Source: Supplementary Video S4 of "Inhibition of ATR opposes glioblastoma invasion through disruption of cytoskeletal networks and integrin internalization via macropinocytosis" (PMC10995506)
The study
The authors use primary human glioblastoma cell lines and mouse brain tumour models to ask whether the kinase ATR, best known for its role in the DNA damage response, has a part in cell movement, and treat cells with ATR inhibitors.

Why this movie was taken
It images the growth-cone-like structures at the ends of the cells' neurite-like protrusions. G7 glioblastoma cells on fibronectin transiently express GFP-tagged α5 integrin (green, an adhesion receptor). 70 kDa Texas red dextran (red), a fluid-phase marker taken up mainly by macropinocytosis, was added for 30 min, then the ATR inhibitor VE822. Yellow means overlap of green and red. A separate movie (Video S3) shows the DMSO control. Single panel, Airyscan super-resolution time-lapse at 37°C. 20 frames; the printed clock runs from 0 to about 9.4 min, so about 30 s per frame. Scale bar 2 µm. The file has no descriptive caption; identity comes from its number and the text.

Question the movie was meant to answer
In cells given the ATR inhibitor, where are integrin and dextran found, and how do the membrane and any labelled structures behave over time?

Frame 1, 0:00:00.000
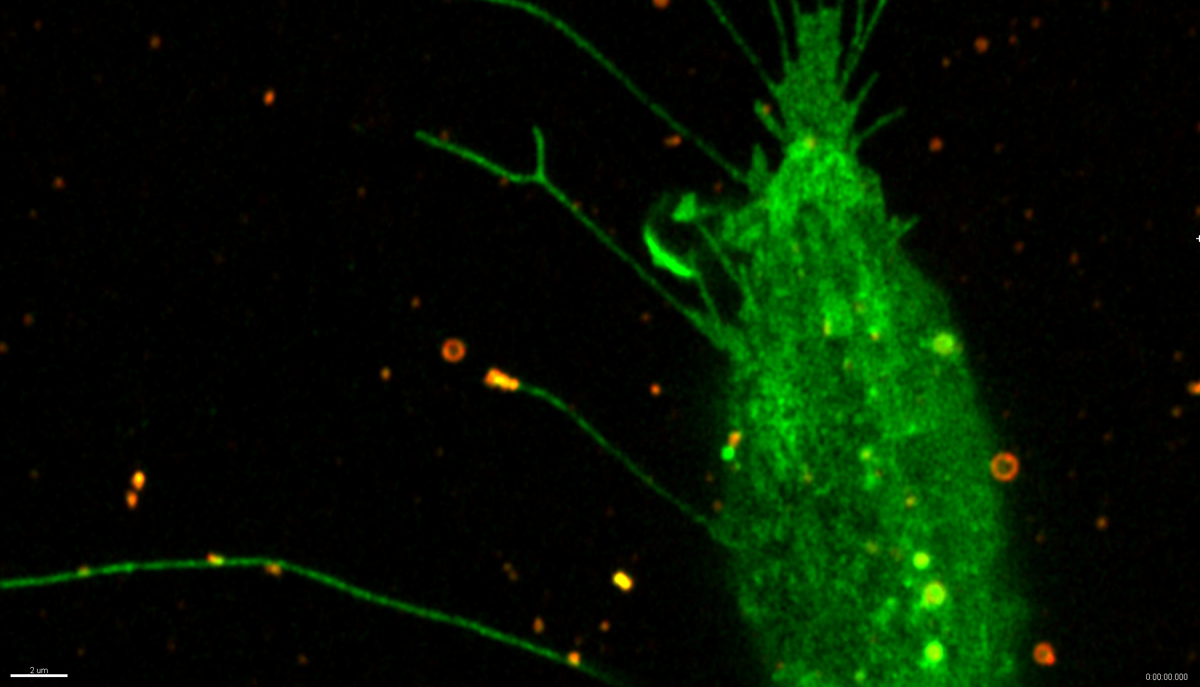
This is the growth-cone-like end of a glioblastoma protrusion, where the cell grips fibronectin and remodels its surface membrane. α5 integrin pairs with β1 to bind fibronectin and link it to actin. In other cells, actin-driven ruffles fold over and seal into macropinosomes, which take in fluid along with surface receptors; integrin is then recycled to the membrane or sent to lysosomes. Dextran marks the swallowed fluid, so vesicles carrying both labels suggest integrin internalised with it. The experiment asks whether this membrane turnover and trafficking change when ATR is inhibited.

Here, with inhibitor present, integrin covers the protrusion, which narrows toward a tip bearing fine filopodia. Long thin processes, one forked, extend from its flank; they could be filopodia or retraction fibres. Beside them a strongly labelled, curved membrane fold stands off the edge, probably a ruffle or a partly formed cup. Inside the shaft, several round integrin-rich vesicles, up to about 0.8 µm across, carry some dextran signal, consistent with macropinosomes. Most other dextran lies outside the cell as spots and rings, probably stuck to the substrate or to shed membrane, so it need not be uptake. A single frame cannot show whether the fold is closing or the vesicles are moving.

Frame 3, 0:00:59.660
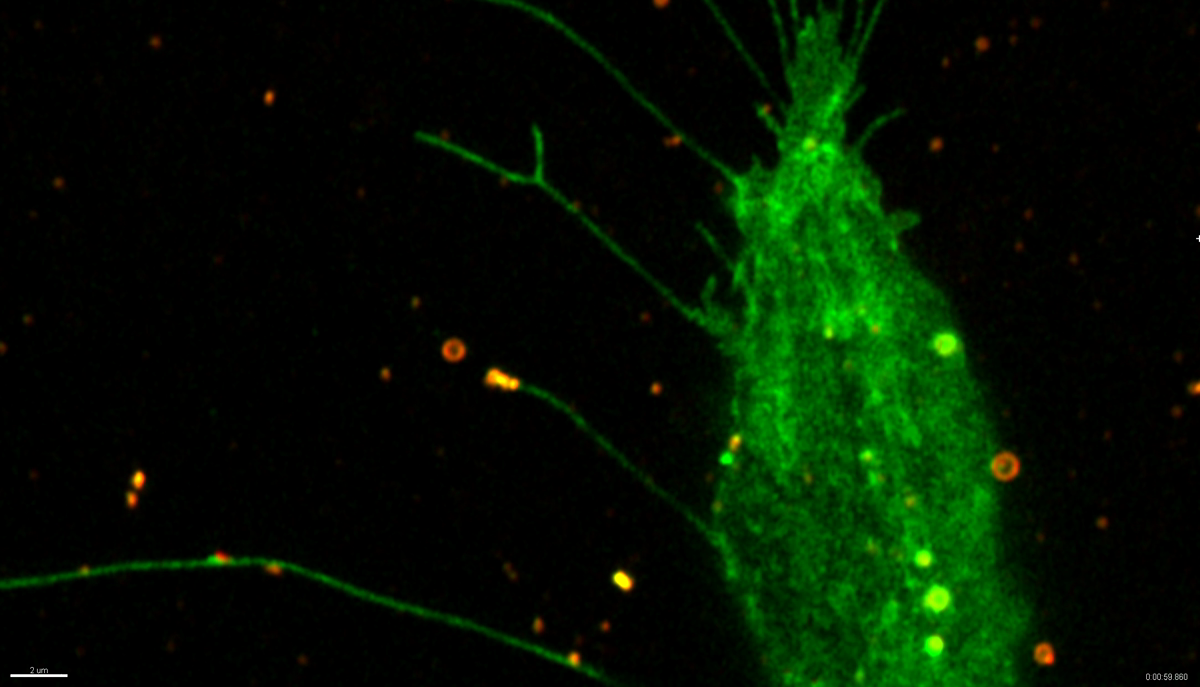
The protrusion takes down its flank fold within a minute, so membrane remodelling stays active with the ATR inhibitor present. The curved fold first shrinks to a compact, integrin-rich clump joined to the flank by a thin stalk, then disappears by about 60 s, leaving only short spikes. Actin that held it out probably disassembled or was pulled back, returning membrane and integrin to the surface. It could instead have closed as a cup, or lifted out of the focal plane, but no new vesicle appears beneath it and it carried no obvious dextran, so uptake is not shown. A small leaf-like protrusion widens on the opposite flank.

The long processes, including the forked one, barely move, suggesting they are anchored to fibronectin. The integrin-rich vesicles persist in the shaft, shifting by about 0.3 µm at most, with no clear directed transport. Dextran outside the cell stays fixed, supporting attachment to the substrate.

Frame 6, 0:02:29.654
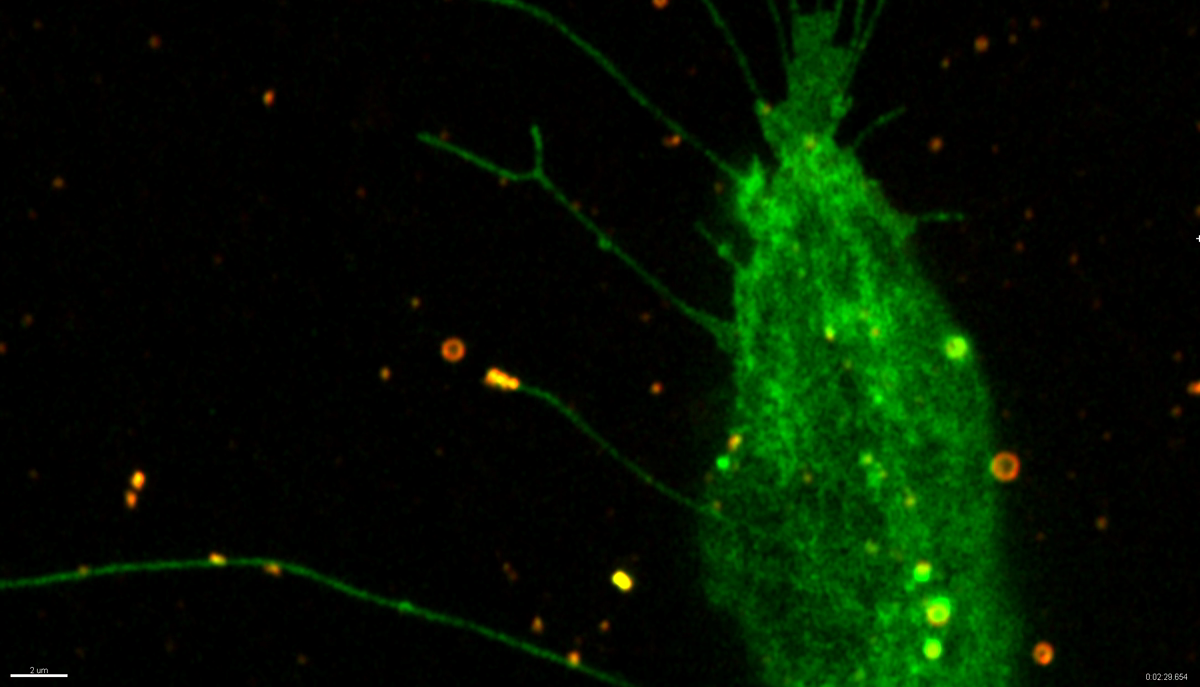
The protrusion keeps remodelling its edge in different ways along its length, with no net advance. On the flank where it had widened, the leaf-like protrusion narrows to a straight spike about 1.5 µm long, probably because its membrane withdraws around a remaining actin bundle. On the opposite side, membrane fills in beside the tip, small spikes give way to a smoother margin, and further back the edge spreads by about 0.7 µm over the base of the dextran-tipped process. This suggests local actin-driven spreading, although a soft swelling would look similar. By 2:29 a faint, blurred patch of dextran appears within the base of the neck, perhaps fluid or a vesicle lying above the focal plane.

The largest integrin-rich vesicle shifts about 0.5 µm away from the tip. Its dextran has formed a rim around a dimmer centre since the start, and is clearest now. The vesicle could be a macropinosome whose dextran coats the membrane, but a freely dissolved marker should fill the lumen, and the rings outside the cell look alike, so the shape does not prove uptake.

Small integrin swellings appear on several thin processes. The one on the longest process seems to move toward the cell at a micrometre scale, possibly as membrane or vesicle transport, while the process itself stays anchored.

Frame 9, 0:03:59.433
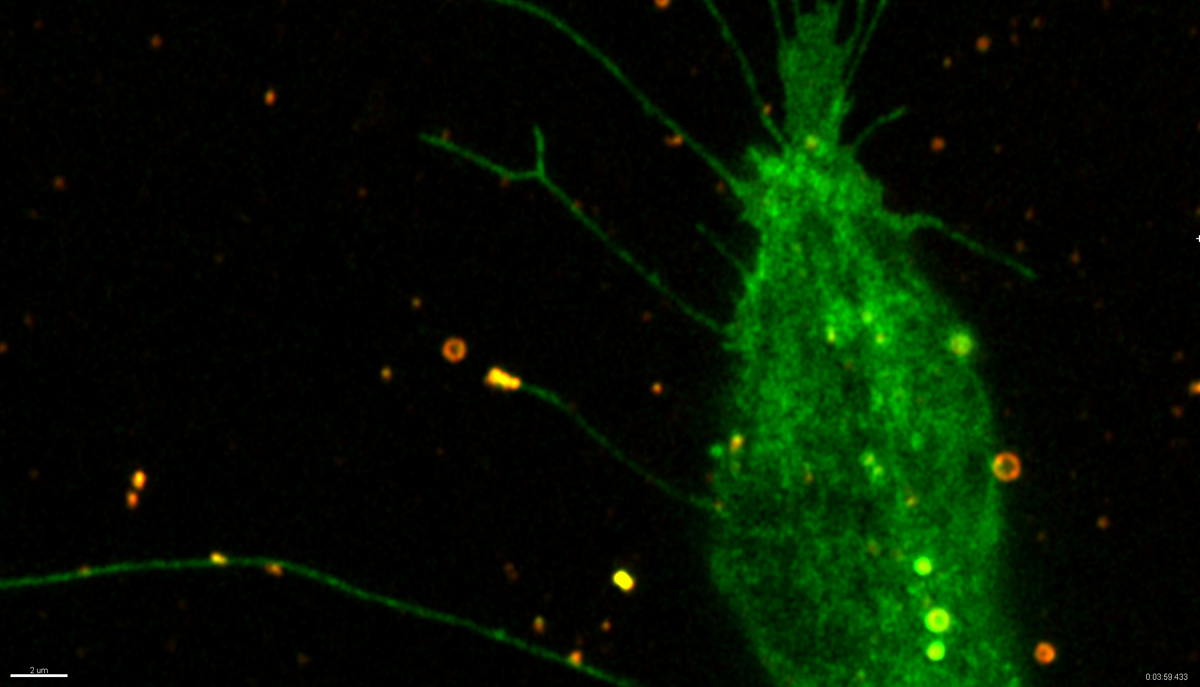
The growth-cone-like end raises and removes another fold within a minute, so ruffling recurs on this flank with ATR inhibited. An integrin-rich patch first appears beside the cell, apparently detached. Thirty seconds later it is a folded, partly hollow loop joined to the flank by a curved stalk, so the gap probably reflects membrane arching out of the focal plane. By 3:59 it is gone, with no new dextran-filled vesicle in focus. The blurred dextran at the neck base peaks as the patch appears, then fades; collapse remains likelier than sealed uptake, but a vesicle above the plane is possible.

On the opposite flank, the short spike grows steadily from about 1.5 to 4.5 µm, roughly 2 µm/min, fitting filopodial actin polymerising at its tip. Its earlier narrowing therefore led to new outgrowth rather than simple withdrawal.

Membrane that had filled in beside the tip draws back, and the rear margin recedes by up to about 0.4 µm, so those advances were transient. The swelling on the longest process travels on toward the cell at about 2 µm/min while its dextran-marked spots stay put, so something moves along an anchored fibre. Shaft vesicles shift only slightly, showing no clear delivery to the edge.

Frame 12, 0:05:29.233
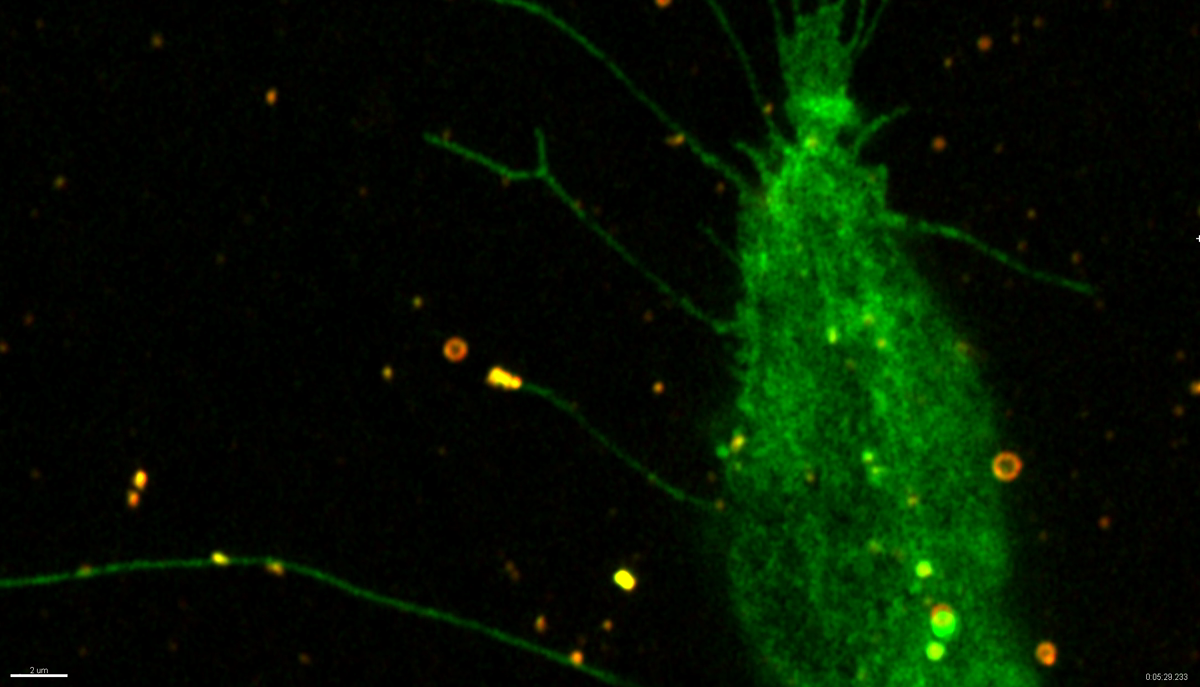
The growth-cone-like end moves its ruffling onto the neck just behind the tip while one filopodium keeps growing. An integrin-rich patch appears on the neck by 4:59 and forms a band across it by 5:29, probably a fold on the upper surface. The band itself carries no obvious dextran, but a blurred dextran patch builds up over the same minute in the shoulder that ruffled earlier, possibly a vesicle or fluid-filled fold above the focal plane. The filopodium lengthens by about 2 µm, fastest midway, suggesting continued but uneven actin assembly. On the opposite flank the shoulder beside the tip withdraws, leaving thin spikes, and the margin by the dextran-tipped process recedes by about 0.4 µm.

The vesicles now change too. One near the filopodium-bearing flank loses integrin and dextran together over 90 s, becoming blurred as it dims. Leaving the focal plane is the simplest reading; emptying at the surface is possible, but selective return of integrin is not supported. The faint dextran spot left there stays fixed like the specks stuck to the substrate. At the large rear vesicle, the whole dextran ring is offset by about 0.3 µm from the integrin body, in opposite directions at 4:29 and 5:29. Stationary particles are not offset, so the vesicle probably jitters between channel exposures; fusion is not shown.

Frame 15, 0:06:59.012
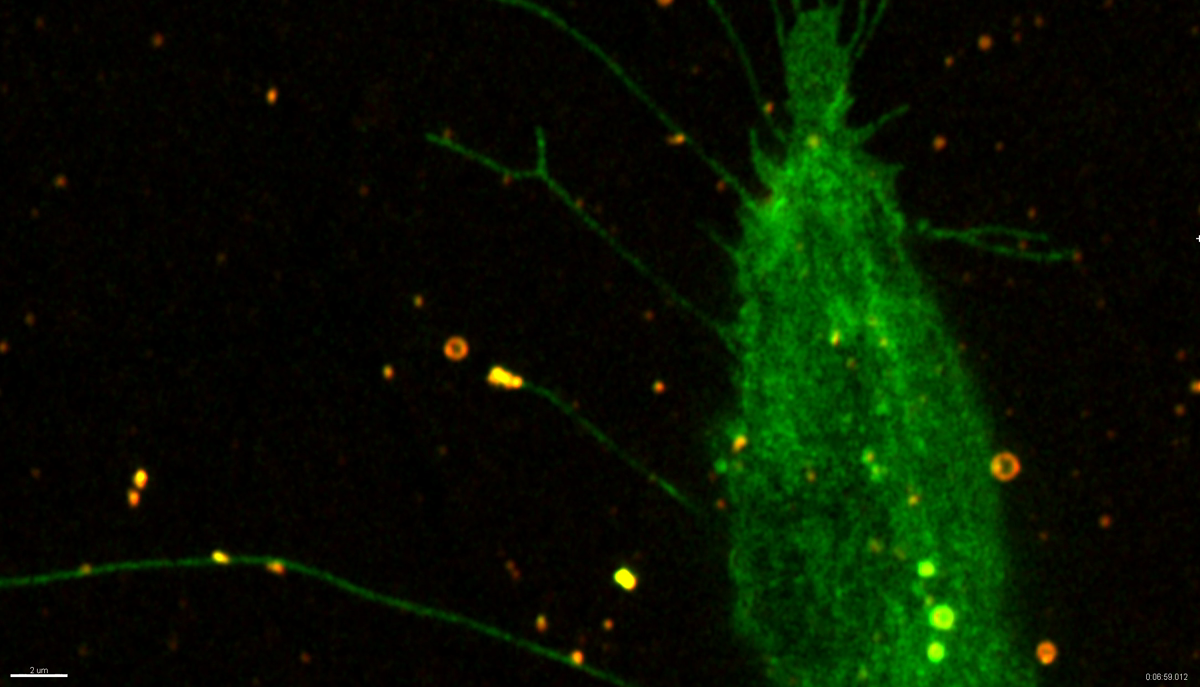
The growth-cone-like end takes down its neck ruffle and turns its growing filopodium into a fork. The integrin-rich band on the neck spreads toward the shaft, fades and is gone within a minute. No dextran vesicle appears beneath it, again favouring collapse over uptake. The blurred dextran in the neighbouring shoulder persists throughout, so fluid or a vesicle may be held there above the focal plane, although its formation was not seen.

The filopodium stops lengthening: its shaft thickens first, then it separates into two arms while its tip pulls back by up to about 1 µm. Probably a bundled pair unzips, or a new actin bundle branches off; the thickening before the split favours unzipping. Its base, like that of the dextran-tipped process, now loses visible contact with the cell, probably because the connecting membrane thins or lifts out of focus; severing is not shown. Near the opposite shoulder, short spikes keep reshaping.

In the large rear vesicle, dextran and integrin now nearly coincide and stay together for a minute. Because the earlier offsets involved the whole vesicle, this probably means it is jittering less, not that a docked vesicle has fused.

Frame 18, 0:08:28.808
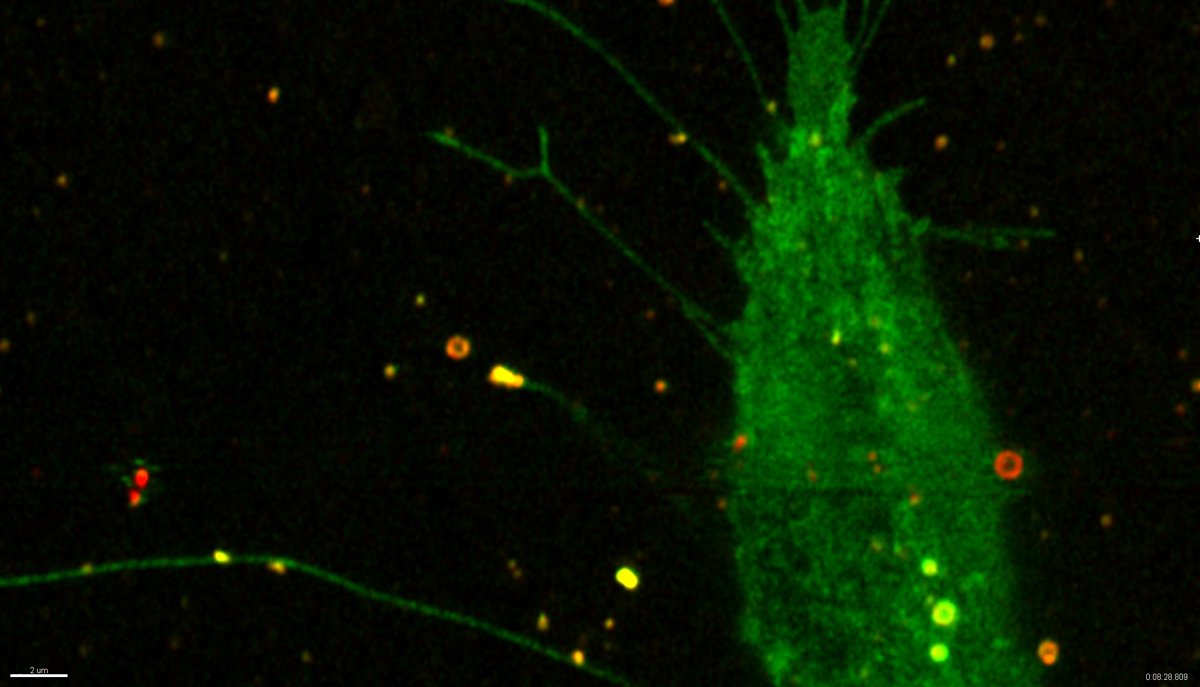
The growth-cone-like end raises another short-lived ruffle, so this cycle continues with ATR inhibited. The integrin-rich shoulder beside the neck, on the flank that ruffled first, lifts within 30 s into a hollow loop that is gone by 7:58. The blurred dextran that had sat in this shoulder since about 5:00 dims as the loop rises and disappears with it, leaving only a fixed speck. Release of trapped fluid as the fold opens would fit, but so would a vesicle moving deeper into the cell, so neither collapse nor uptake is settled here.

The forked filopodium keeps one arm while the other bends and shortens by about 2 µm, probably as its actin disassembles or is pulled back. Its base now appears to touch the cell again, arguing against severing. Nearby, a spike on the neck lengthens by about 0.6 µm. The base of the long forked process splays into two strands while its outer part stays anchored.

The large rear vesicles hold both labels with little movement. A mid-shaft vesicle pair seems to lose integrin at 8:28, but extracellular particles at the same height lose that signal too, so this is a recording fault, not recycling.

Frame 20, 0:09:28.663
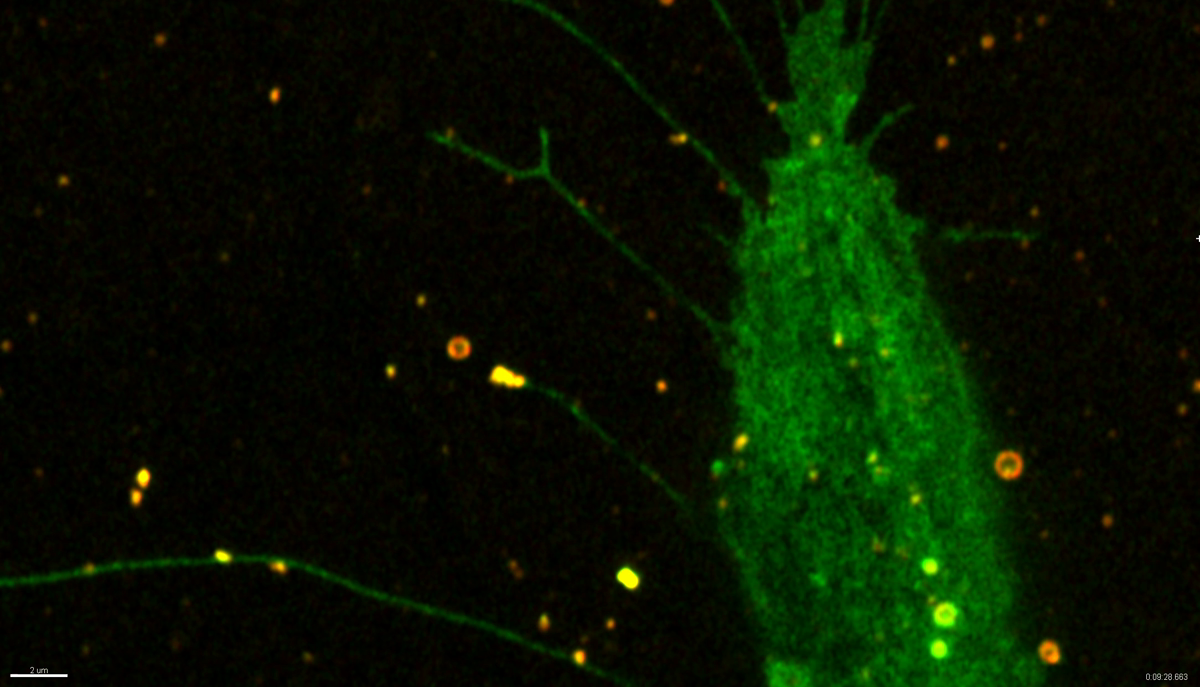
The growth-cone-like end shifts its remodelling back to the neck behind the tip. On the filopodium-bearing side, membrane spreads between filopodia, moving the edge out by about 0.4 µm by 8:58 and up to about 0.5 µm by 9:28, probably as a small actin-driven sheet. On the other side only a small web of membrane fills in at the base of the neck, so this is local reshaping rather than advance.

The forked filopodium loses its shorter arm. A stub persists at 8:58, then only one thin strand remains and its tip has drawn back by about 0.5 µm; retraction or re-zippering along its neighbour would both fit. Its link to the cell is faint again. The splayed base of the long process also becomes a single strand, favouring re-bundling there.

Integrin signal returns to the mid-shaft pair and to extracellular particles together, confirming the recording fault. The large rear vesicles keep both labels, nearly motionless. Over the movie, then, ruffling and filopodial turnover continue with ATR inhibited, while no fold is seen becoming a dextran-filled vesicle; whether this differs from normal requires the DMSO control.

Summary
The growth-cone-like end of this glioblastoma cell displays α5 integrin, which in other cells links fibronectin to actin. With ATR inhibited, it keeps remodelling its membrane without clear net advance. One flank raises and loses three folds: one present at 0:00 and gone by about 1:00, a second gone by 3:59, and a third gone by 7:58. A further band appears on the neck by 4:59 and clears by 6:29. Each lasts about a minute or less, probably because actin pushes membrane up and then disassembles.

On the opposite flank, a spike about 1.5 µm long at 2:29 becomes a long filopodium by 5:29, forks by 6:59 and is a single shortened strand at 9:28. Long thin processes stay anchored; a swelling runs along one toward the cell at about 2 µm/min until 3:59.

Inside the shaft, large vesicles with integrin and dextran were present from the start. The rear ones persist to the end, and the largest shifts less than 1 µm overall. One near the filopodium-bearing flank loses both labels together from about 3:30, probably by leaving focus.

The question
The movie answers this partly. Integrin covers the surface, processes and folds, and overlaps dextran in persistent, almost immobile shaft vesicles (0:00, 2:29, 9:28). Most other dextran stays fixed outside the cell, and its particles also give integrin-channel signal, so overlap alone does not prove uptake. Folds rise and disappear without any visibly becoming a vesicle. Blurred dextran patches near folds (2:29 to 2:59, and about 5:00 to 7:28) mean uptake above the focal plane cannot be excluded.

In the companion DMSO movie, small integrin-ringed vesicles appear and move near the ruffling edge, and dextran-bearing spots in the shaft increase. About half of those spots lie within 0.3 µm of a spot 30 s earlier, against about 85% here, where their number stays steady. This fits vesicles being retained or stalled when ATR is inhibited. But each condition is one cell, the DMSO plane appears to cut through the cell interior while this one seems near the surface, and some still spots here may be stuck beneath the cell. Replicates and matched planes are needed.

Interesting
1. The dextran-tipped process ends in an integrin-bearing body, and rings up to about 1 µm across lie outside the cell. These could be migrasomes, which in other cells form on retraction fibres and carry α5 integrin (PMC5674152). Confidence is low: dextran may simply stick to debris. Test with tetraspanin-4 labelling and electron microscopy.

2. A blurred dextran patch builds up in the flank shoulder by about 5:00, stays for two minutes, and vanishes when the third fold rises and falls by 7:58. The fold may have held fluid and then opened, which would be failed macropinocytosis. The timing is clear, the mechanism low confidence, because a vesicle could have moved out of view. Test with rapid z-stacks and a membrane label, with dextran left in the medium.

3. The filopodium grows at roughly 2 µm/min at first, thickens, then splits, suggesting parallel actin bundles that unzip. The splitting is clear, the mechanism only moderately likely; a new branch is possible. Test with two-colour imaging of actin and fascin, with and without inhibitor.

